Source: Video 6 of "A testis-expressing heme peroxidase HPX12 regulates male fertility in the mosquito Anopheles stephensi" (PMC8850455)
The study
The authors inject double-stranded RNA into the thorax of 1–2-day-old adult males to knock down the heme peroxidase HPX12, with dsRNA against bacterial LacZ as control. They then examine the male reproductive organ (testis, seminal vesicles, accessory glands), the sperm, and egg laying and hatching after mating.

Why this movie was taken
It belongs to a group of videos (S1–S6) cited for sperm motility. A freshly dissected male reproductive organ is placed under a coverslip and pressed gently until it ruptures and releases live sperm into saline at room temperature. It is filmed by transmitted light with a 40x objective (400x) and a digital camera. There is one panel, with no fluorescent marker, printed label, clock or scale bar; frame interval and duration are not stated. Neither the caption nor the frames say whether this male is control or HPX12 knockdown, so the treatment is unsure.

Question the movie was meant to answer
Do the released sperm move, and what are their shape and type of movement?

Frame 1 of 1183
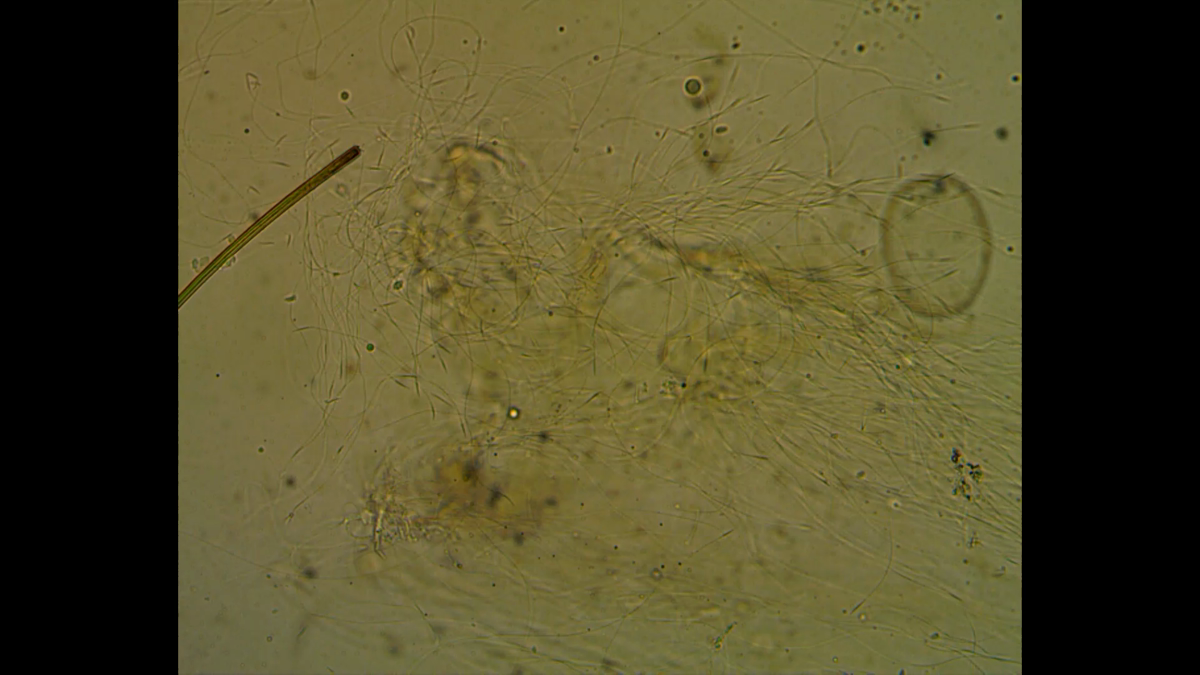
The male reproductive organ of this *Anopheles stephensi* has burst under the coverslip, and its sperm have spilled into the saline around the torn tissue. In mosquitoes, sperm develop in the testis as cysts of sister cells lying side by side, then mature sperm wait in the seminal vesicles until mating, when accessory-gland secretions accompany them into the female. Each sperm is a slender head on a very long flagellum, whose axoneme bends as dynein motors slide its microtubules using ATP, much of it probably supplied by the mitochondrial derivatives running along the tail. HPX12 is a heme peroxidase, so its loss might disturb redox balance and harm sperm formation or movement; the movie asks whether released sperm beat, and how, though this male's treatment is unknown.

At this moment many sperm look structurally intact: hair-thin flagella extend far from the tissue, and the short, darker, tapered rods, some continuous with a thread, are probably heads. On one side of the tissue sperm still lie in roughly parallel streams, perhaps keeping their packing from the organ or combed by outflow, while elsewhere they are separated, curved or looped. These curves could be bends of beating or passive coiling; a single frame cannot show motility.

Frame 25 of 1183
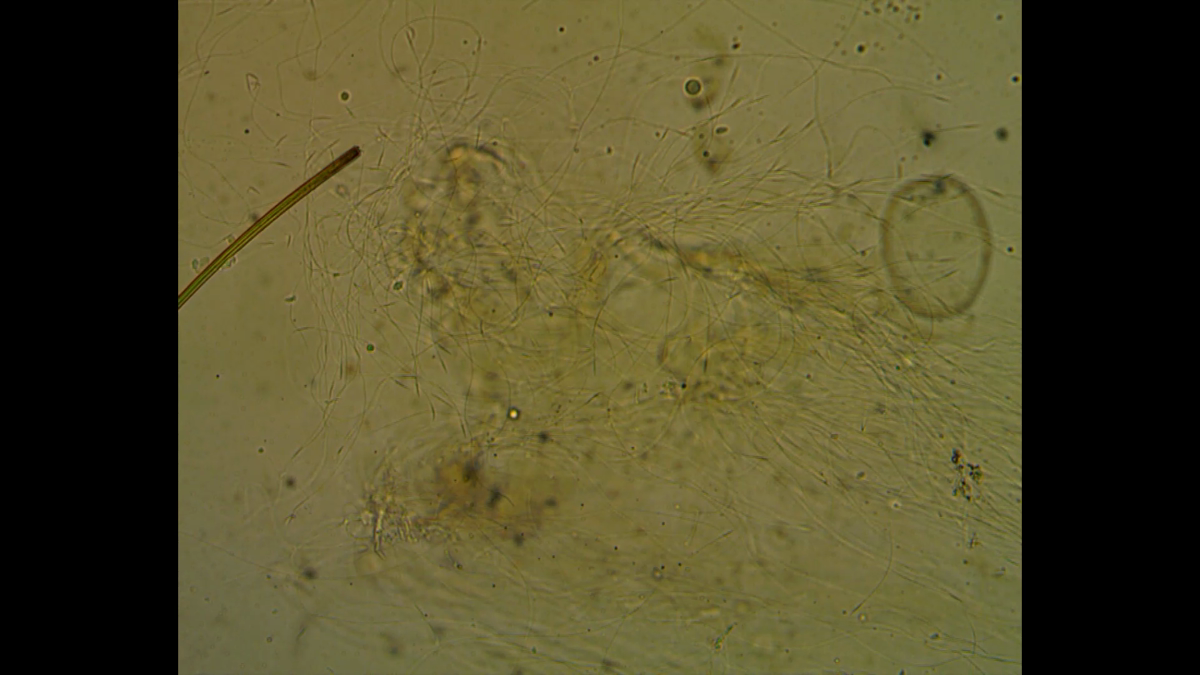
The released sperm make no obvious progress over this short interval: the main looped flagella and the parallel streams beside the torn tissue keep their overall arrangement. Small particles among them also stay near their positions, so there is no strong current through the saline. If outflow combed the streams into line, that flow has largely stopped, and the packing now persists by itself, perhaps because the long tails are tangled or stuck to tissue and glass.

In the loose fringe along the tissue, fine threads and rod-like heads do look slightly displaced or more distinct at moments. The tissue and bristle make the same small nudge and mostly return with them, so this is the specimen shifting and slightly refocusing, not flagellar bending; once the shared shift is allowed for, little change is left in the sperm. Motility is therefore unproven, and so is immotility: the frame interval is unknown, the interval is short, and a tethered sperm can beat without moving away.

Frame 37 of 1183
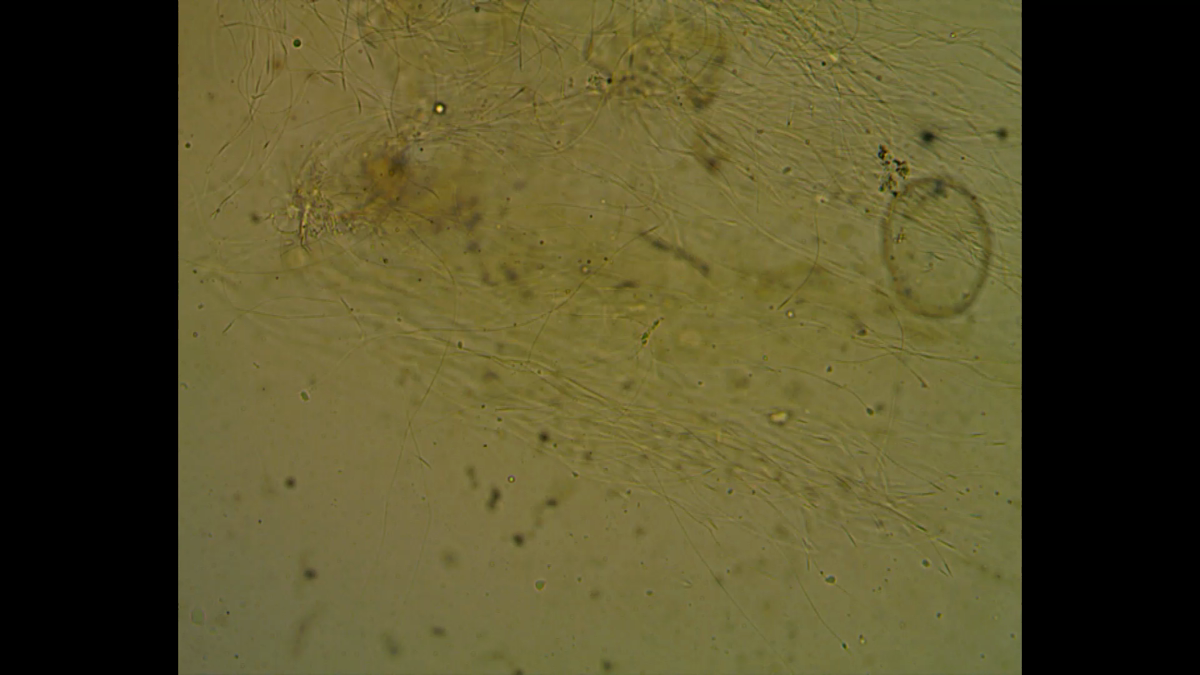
The sperm travel together with the torn organ here because the specimen is being moved and refocused, not because they swim. Tissue fragments, debris and flagella all shift by about the same distance in the same direction, and one gently curved flagellum below the tissue keeps nearly the same bend. That sperm shows no clear beat over this interval, although slow or small bending could be missed.

The newly exposed edge shows how far the sperm have spread. They form a broad, roughly parallel stream that frays into single long threads, some joined to short tapered rods that are probably heads, while the saline beyond is almost free of sperm. Most have therefore stayed near the mass, probably through tangling or adhesion, though recent release or weak propulsion would look similar.

One correction: some dark spots that seemed stationary earlier belong to the optics, so they were not evidence against flow; particles that move with the tissue remain valid references.

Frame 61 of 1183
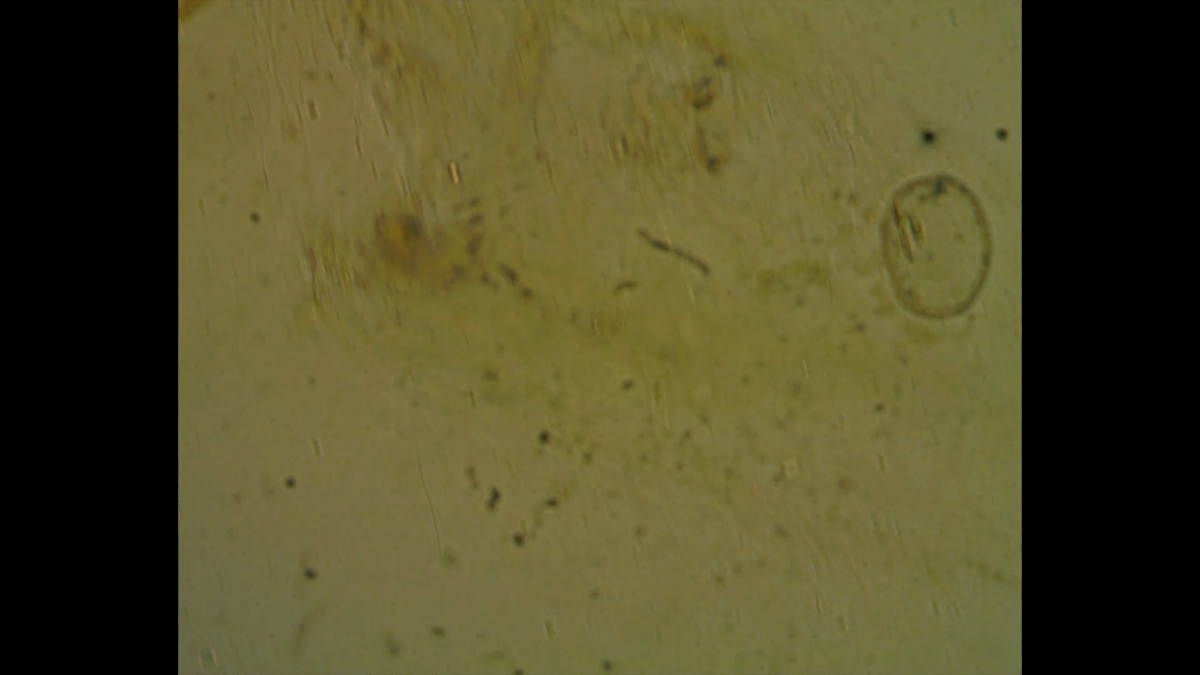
While the specimen is held still for most of this interval, the sperm stay put. The parallel stream below the torn tissue, the long crossing flagella and the loops beside the pigmented fragment keep their courses and curvature, with no obvious travelling bend and no sperm leaving the mass. That favours passive tangling or adhesion over vigorous swimming for these sperm. Slow or shallow beating, or beating in crowded or out-of-focus regions, could still be missed, and the unknown frame interval prevents any judgement of beat rate.

The sudden displacement at the end is the specimen being moved: tissue, debris and sperm all smear in one direction, which says nothing about dynein activity. The lost flagellar detail is motion blur, not dispersal or damage.

The oval ring and the dark central rod stay fixed as debris and tissue slide past, so they are probably optical dirt; that rod should not be counted as a sperm head.

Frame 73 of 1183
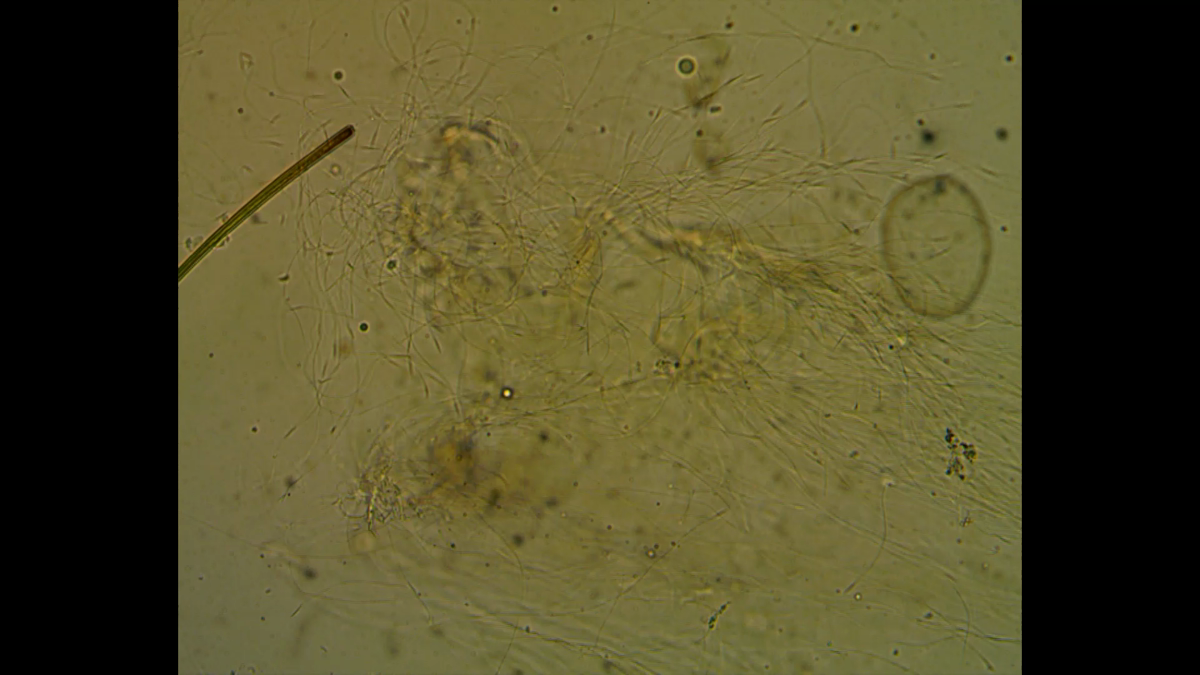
The torn organ has been carried back almost to its opening position and brought to rest, and its sperm reappear as intact-looking long threads, so the lost detail was indeed blur rather than damage. Tissue, sperm and a thick bristle, probably cuticle from the male's terminalia, all shifted together, so none of this displacement reflects swimming.

The sperm have regained much the same layout around the mass as at the start. On one flank they run in dense, nearly parallel streams, perhaps keeping some packing from the seminal vesicle or testis, or combed by outflow. Around the rounded tissue they cross and loop singly, with many short, dark, tapered rods, probably heads, some leading into a flagellum. The tangles could hold cells in place even if their axonemes beat.

This single sharp view after the move cannot show whether they beat. The recording holds each picture for about six file frames, so a short rest contains only a few independent views; the opening rest still spanned several new pictures, and its stillness keeps some weight.

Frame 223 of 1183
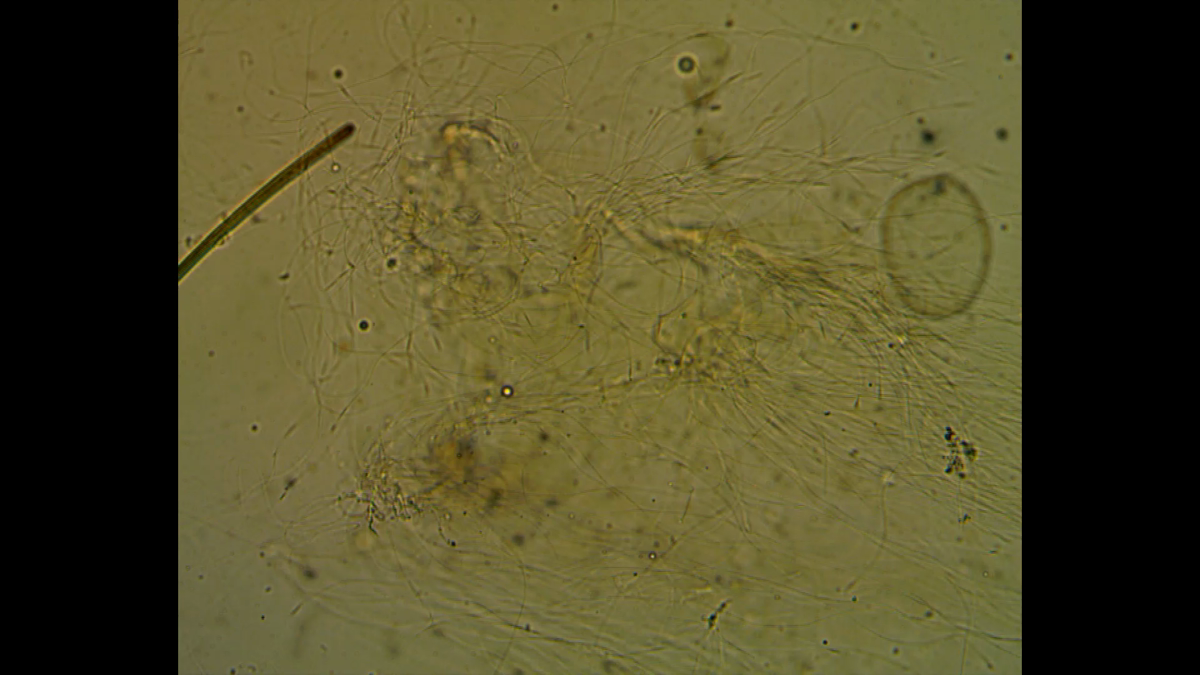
Nearly all the released sperm stay in place through this much longer stretch with the specimen at rest, which strengthens the case that these cells are not swimming forward. The dense stream on one flank keeps its course, and in the loose fringe beside the bristle the traceable threads and head-like rods keep their positions and angles relative to the tissue. The exception is one long, isolated tail in the saline above the tissue: it shifts slowly sideways by a few tail widths while its neighbours stay put. It moves one way only and keeps its kink, so this looks like drift or slow relaxation after the move rather than a beat.

The largest change comes early, when the plane of focus shifts: some heads and loops fade while others sharpen, and the bristle and particles change with them. That reveals sperm lying at several depths, not sperm bending or leaving.

Tangling or adhesion could prevent progress but would not readily stop all bending, so weak or absent axonemal activity is now more likely for the visible sperm. Small, slow beats remain possible, and dissection, pressure or saline could have stopped them as readily as HPX12 loss.

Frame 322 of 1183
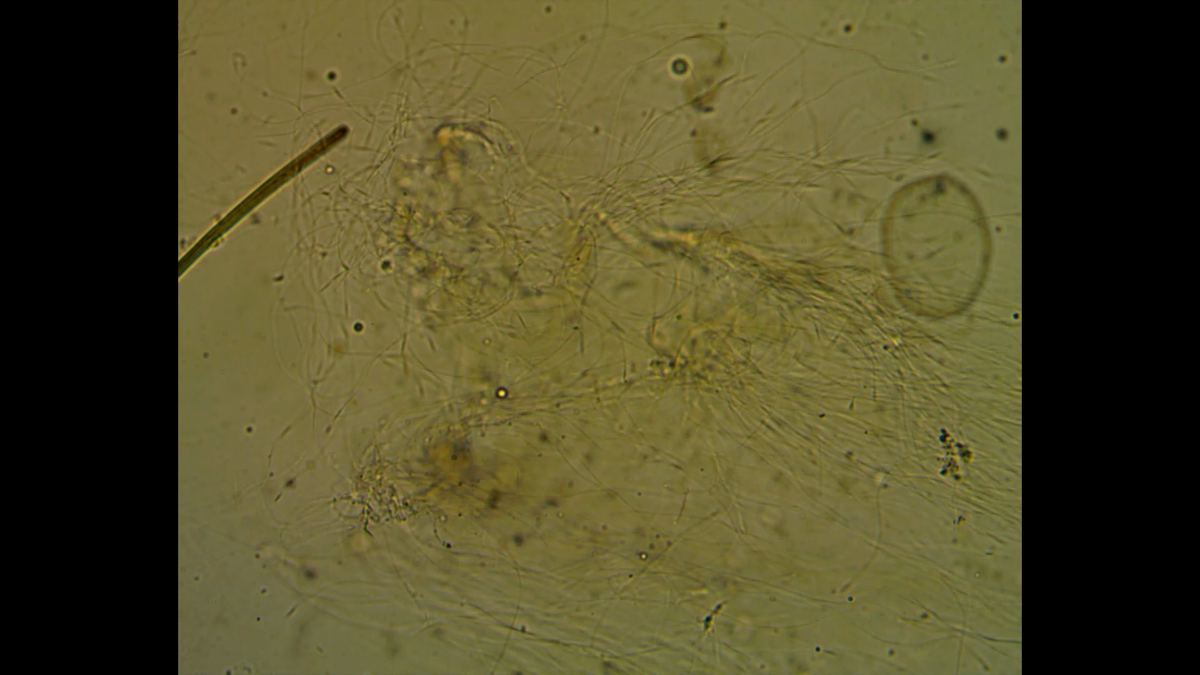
The sperm remain quiescent: for most of this interval the threads between the bristle and the torn tissue keep the same bends, crossings and head angles, and the dense stream on the opposite flank holds its course. The isolated long tail above the tissue continues its slow, one-way sideways drift with its kink unchanged, so it too shows no beat. At the end, tissue, bristle, bubbles and sperm all shift together while the oval ring stays fixed. That is the specimen being moved or drifting, perhaps with slight refocusing, and not propulsion.

Because one tail drifts and small particles jiggle in place, probably by Brownian motion, the recording is live here and the unchanged bends are not an artefact of repeated pictures. Crowding is a poor explanation for loose tails. Their axonemal dyneins may be inactive, from lack of ATP, from damage, or because the sperm were never switched on. In *Aedes aegypti*, sperm in the male's seminal vesicles are mostly inactive and become rapidly motile once deposited in the female [PMC6898104]; these sperm may likewise lack an activating signal. Stillness therefore cannot by itself point to HPX12 loss, and very small beats remain possible.

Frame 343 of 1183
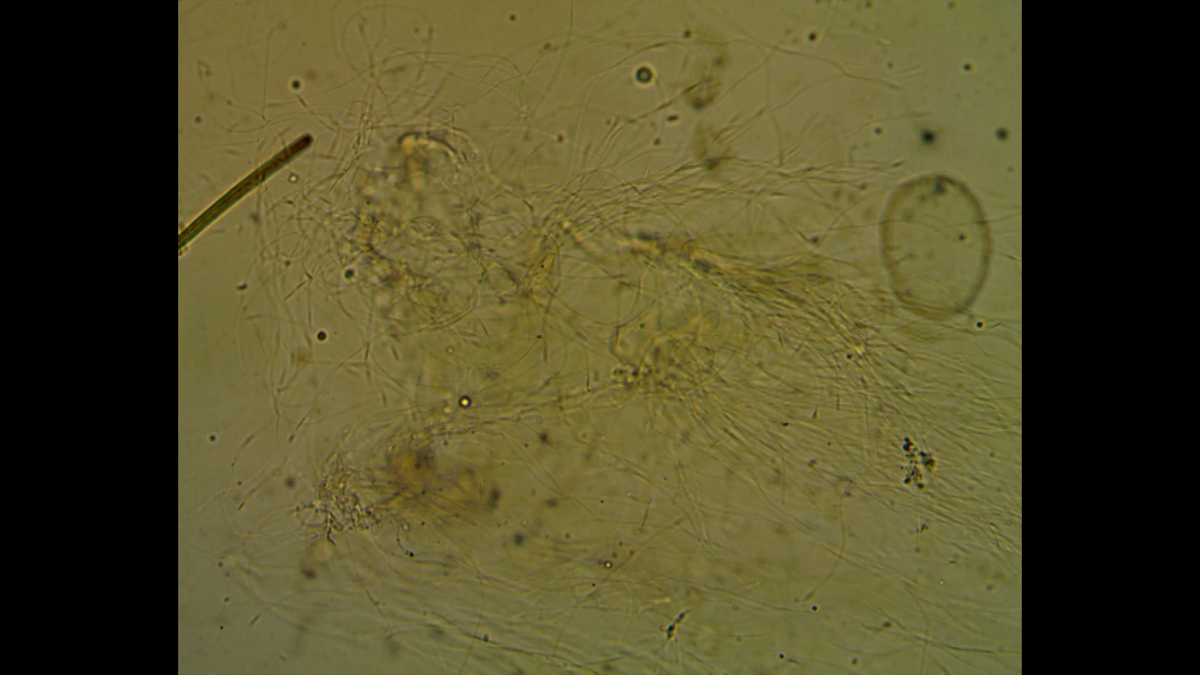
The sperm still show no visible beating: each traceable tail, crossing and head in the loose fringe beside the bristle keeps its shape while the whole preparation is carried sideways. Tissue, bristle, bubbles and sperm all move gradually by nearly the same amount and the oval ring stays fixed, so this is the specimen being shifted or drifting under the objective. A current through the saline would probably have carried loose particles past the tethered sperm and swept the free tails, and neither happens.

The steady displacement adds something: the picture is updating across this interval, so held frames cannot explain the unchanged bends here. That makes axonemal quiescence, at least for large bends, a firmer reading for these sperm. Slight refocusing makes some threads and heads crisper, but no new shape or arrangement. Small-amplitude beating could still escape detection, and the stretch is short and of unknown duration. The cause, whether lack of activation, handling or HPX12 loss, remains open.

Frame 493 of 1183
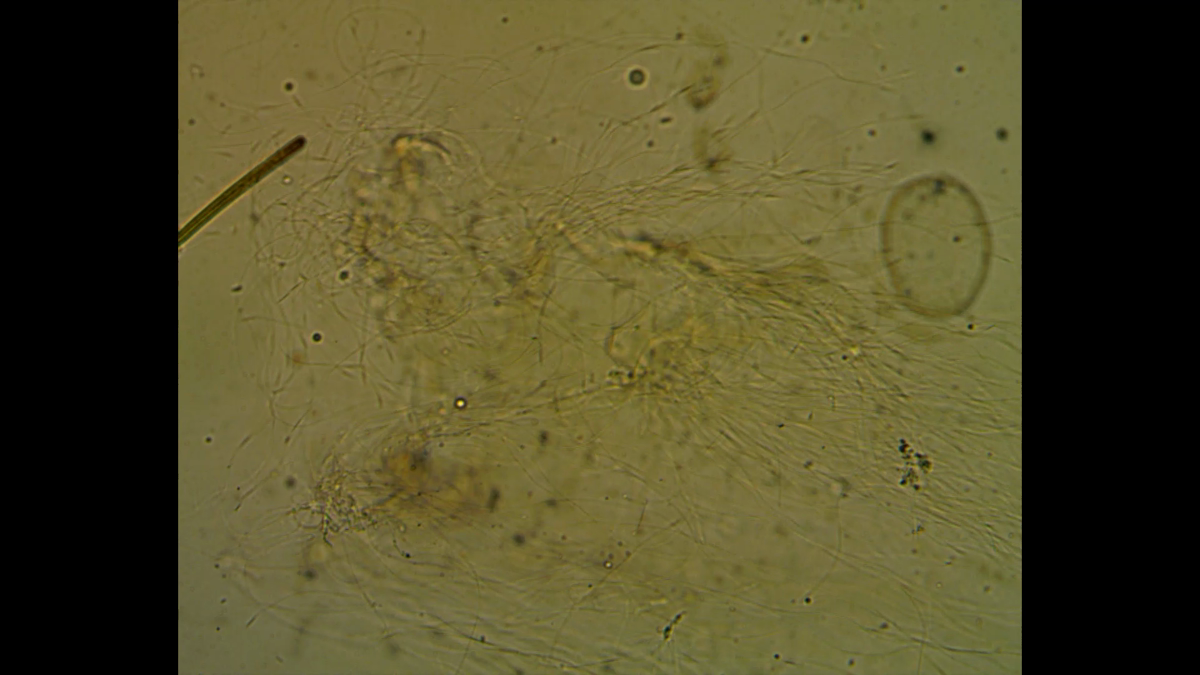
The sperm stay quiescent through a longer rest. In the loose fringe beside the bristle, the long tails, the V-shaped crossing of rod-like heads and the thread running from the small tinted particle keep the same shapes and angles, and the dense stream holds its course. The whole preparation is nudged very slightly back and forth early in the rest, and small particles keep jiggling in place, so the recording is live and held pictures do not explain the unchanged bends. Sustained beating at an amplitude visible here should have changed at least some of these bends, so low or absent axonemal activity remains the best reading.

At the end, the bristle, tissue, bubbles and sperm shift in the same direction and the focal plane changes. Structures toward one edge of the view move nearly twice as far as those toward the other, in an even gradient that ignores whether they are tissue, sperm or free particles. The camera probably read the picture row by row during the move, so this is neither saline flow nor propulsion. The tails that fade or sharpen lie at other depths, so this shows neither loss nor bending of sperm. Nothing here separates unactivated sperm from sperm damaged by handling or affected by HPX12 loss.

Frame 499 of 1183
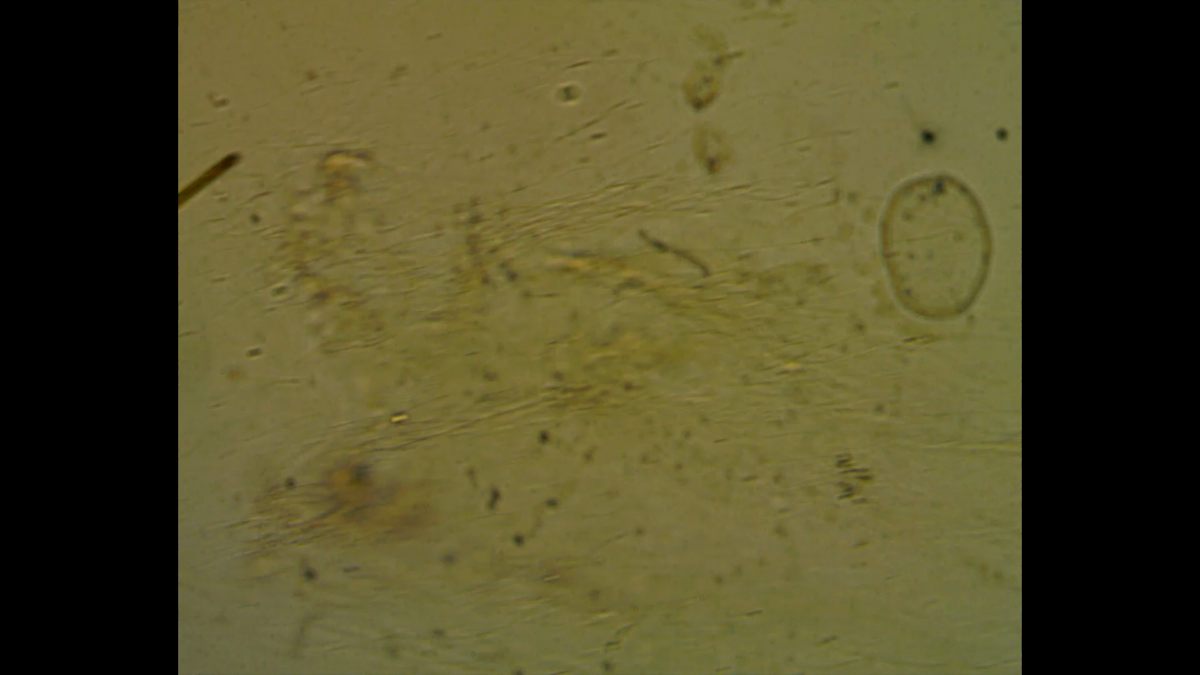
The sperm are carried passively with the ruptured organ in this short interval; nothing here shows them swimming. They keep the same shapes and positions at first, in a picture so unchanged that it may be a held frame. Then tissue, bristle, bubbles, pigment granules and sperm all jump in the same direction by nearly the same distance. Motors in separate axonemes, in cells pointing many ways, could not produce one shared shift that also carries cuticle and bubbles, so the preparation itself is being moved.

The sperm now seem combed into parallel streaks, but this is motion blur: tails lying along the movement survive while crossing tails and loops smear out, and even round bubbles are drawn into bars. The cells have probably not realigned, dispersed or broken. Bending cannot be judged during the move, so the evidence for quiescence is neither strengthened nor weakened.

The tinted flecks above the tissue stay fixed with the oval ring, so they too are probably optical dirt, not tissue.

